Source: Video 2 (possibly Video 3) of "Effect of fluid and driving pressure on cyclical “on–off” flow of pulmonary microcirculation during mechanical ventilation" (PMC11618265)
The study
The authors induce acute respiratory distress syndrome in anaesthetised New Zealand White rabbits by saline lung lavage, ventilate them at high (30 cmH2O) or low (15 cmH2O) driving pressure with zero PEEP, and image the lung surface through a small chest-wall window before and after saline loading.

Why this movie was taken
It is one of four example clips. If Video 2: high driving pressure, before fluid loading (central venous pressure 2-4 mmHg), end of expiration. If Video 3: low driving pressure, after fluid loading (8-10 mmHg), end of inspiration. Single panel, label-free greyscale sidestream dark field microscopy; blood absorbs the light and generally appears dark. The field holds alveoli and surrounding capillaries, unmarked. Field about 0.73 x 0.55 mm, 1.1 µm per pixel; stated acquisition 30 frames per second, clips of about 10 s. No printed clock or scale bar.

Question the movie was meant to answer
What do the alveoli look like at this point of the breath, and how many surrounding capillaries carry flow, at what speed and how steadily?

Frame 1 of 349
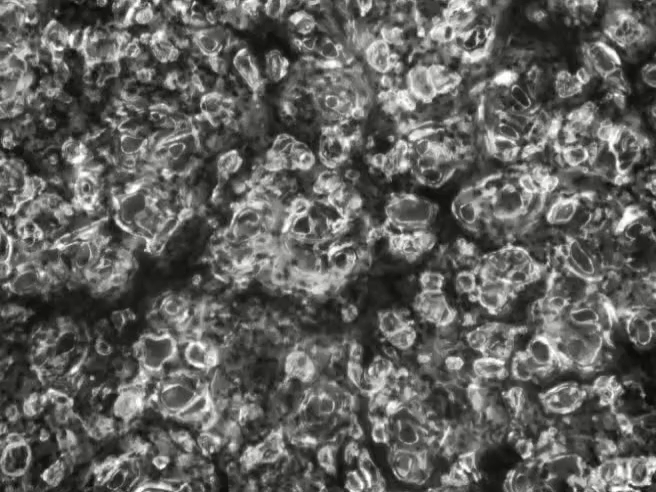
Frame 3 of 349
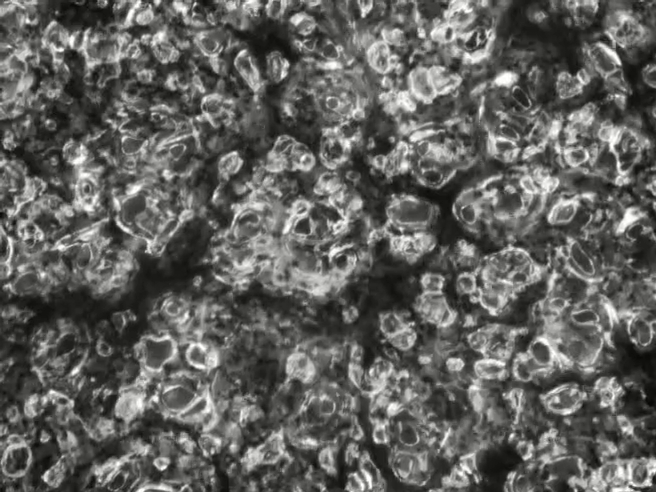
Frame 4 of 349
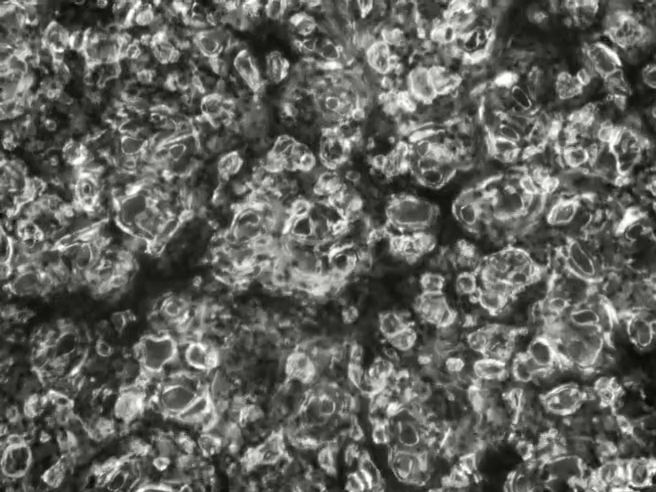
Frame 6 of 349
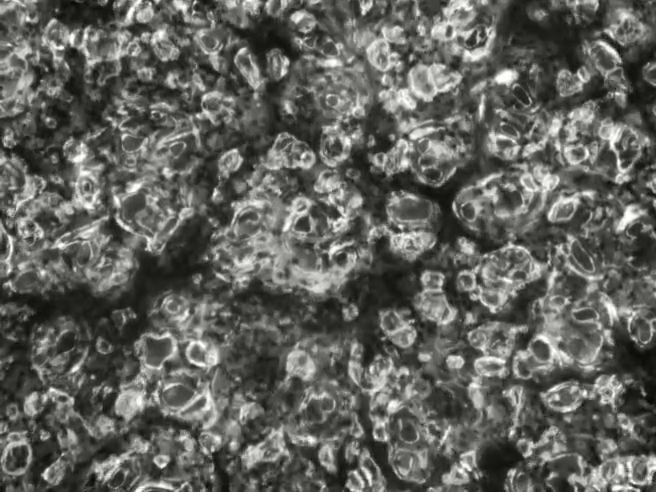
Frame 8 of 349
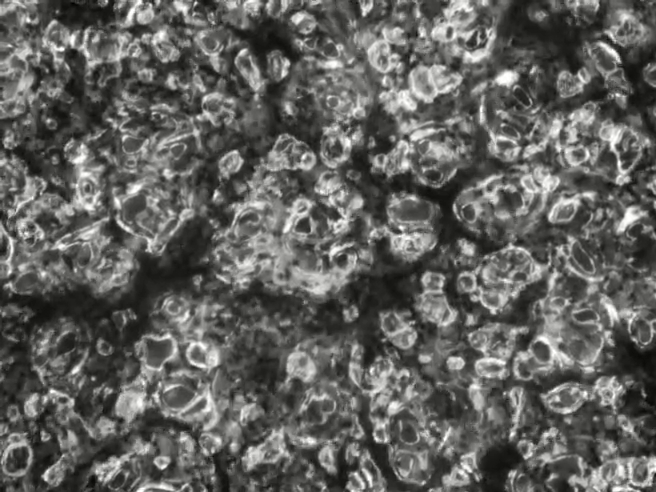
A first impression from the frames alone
Perfusion is a transient still rising 10 s into the apparent pause. Seen: the upstream stretch of the vessel is hard to trace early, becomes a continuous dark line after about frame 66, and is darkest near the end. Noted streak speeds rise from about 300 to 560 µm/s, and the capillaries over the oval cluster fill later. Inference: blood may be refilling vessels after a preceding squeeze, perhaps the last inflation, so the clip would record recovery and not a steady state. A flow score would then depend on when in the hold it is taken. Established: SDF commonly uses green light near an isosbestic point, so lower oxygen saturation alone should not explain the darkening.

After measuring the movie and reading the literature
One lung vessel darkens briefly, then mostly levels off
A small lung-surface vessel grows somewhat darker over the first three to four seconds of the clip and then mostly levels off, with no statistically reliable rise in blood speed and no general filling across the field, so the movie does not show circulation still recovering after ten seconds.

The claim that perfusion is still rising ten seconds into the clip needs three things: continued darkening, a reliable speed rise, and a tie to the last breath. The first two came out against it and the third cannot be tested, because no airway pressure or ventilator phase was recorded.

What is seen is smaller. The vessel above the oval cluster darkens early: 4 of 5 tiles along it lose 5.5-8.1 grey levels without loss in the flanks, and 1 does not. In 3 of 4 lower stretches the fall has a time constant near 1.5 s; one does not fit, and the stretch just upstream goes on falling slowly. The junction settles by about frame 100. The vessel can already be traced in the first 30-frame average, so it does not appear at frame 66. The lowest axis value is indeed late, at frames 251-300, partly through a one-frame step after a bright body passed.

This vessel is not special. Early, 50 of 156 tiles in the field darken by more than 5 and 15 lighten; late, 25 darken and 39 lighten; only 3 darken in both periods. Thin vessels dip by about 3 grey levels and come back. An early excess of darkening tiles also occurs in the two other movies tested, including the stable one. The main clip drifts about 8 px in the same seconds. A start-of-clip settling of tissue, focus or coding is therefore the simplest inference, though blood refilling is not excluded.

Blood does flow in one direction as bright gaps, in 11 of 11 windows. Speeds in sixths are 346, 412, 544, 512, 610 and 544 um/s with overlapping intervals; other windows zigzag between 363 and 594. Early and late halves, 380 and 512, do not separate (p 0.15). A modest rise cannot be ruled out. Gaps are again large at frames 222-250, so flow is intermittent, as the supplement says of Video 2.

One of two patches sampled in the oval cluster does darken until the end. That is the part of the first reading that holds, but its cause is untested.

The paper gives one score per clip and no within-clip course. Breath-hold changes in flow are known from end-expiratory occlusion in patients and rabbits. Nothing new is established here.

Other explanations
(a) True red-cell refilling of this vessel over 3-4 s, about 0.2. For: tau about 1.5 s in 3 of 4 lower stretches, junction follows, per-second streak SD 8.6, 6.2, 4.5, 3.1. Against: vessel within the ordinary range of field tiles; 1 of 5 tiles does not darken; bright gaps return (SD 9.9, 9.2 at frames 211-270). (b) Chance sampling of intermittent bright gaps, no trend, about 0.1. For: gaps at frames 1-5, 26-34, 222-227, 241-249, 333-339; permutation p 0.13-0.25. Against: smooth early fall in the profile minimum and in tiles without streaks. (c) Codec convergence, about 0.1. For: keyframe brightness steps every 30 frames, early bias in all three movies tested, one-frame step at 246. Against: the fall is also there in keyframes alone over the first four. (d) First reader's whole-bed refilling still rising at 10 s, about 0.05. For: late axis minimum, y 55-75 still falling, oval lower-left patch, highest speed estimate at frames 233-290. Against: late tiles lighten more often than darken (39 v 25 of 156), no significant speed change. (e) Frame-rate alias: unlikely, single bright bodies followed over 4-6 frames.

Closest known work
Nearest opened: PMC6686261 (passages): cardiac output changes during an end-expiratory occlusion, maximal in the last seconds of a 15-s hold. Same: circulation need not be steady during a hold. Differs: patients, systemic output, no capillaries. PMC6985311 (opened, passages): the same manoeuvre in ventilated rabbits, with changes in aortic and caval flow; no lung microscopy. PMC11618265 (source, opened): same tissue and method, one score per clip. PMC7145899 (opened, passages): review of lung intravital microscopy; no hold transient in the passages returned. PMC9861575 (not opened, abstract): SDF of pig lung at several PEEP levels. Left as new: nothing established; only an untested idea that the first seconds of a lung SDF clip may differ from the rest.

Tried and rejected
Per-event centroid tracking was unstable (for example -80 um/s for the event at frames 1-5, and 294-520 for others), so space-time correlation with synthetic checks replaced it. Monotonic speed rise not supported by bootstrap or block permutation. General filling not supported by ridge masks or tiles. My earlier reading of a change local to this vessel was dropped: tiles elsewhere do the same, and the vessel is within the field's range. Late-minus-early map: 18.4% of pixels darker by >15 and 11.5% brighter, with bright airspace spots vanishing, so darkening elsewhere cannot be read as blood. Files 2 and 4 are not fair fixed-vessel tests because of drift.

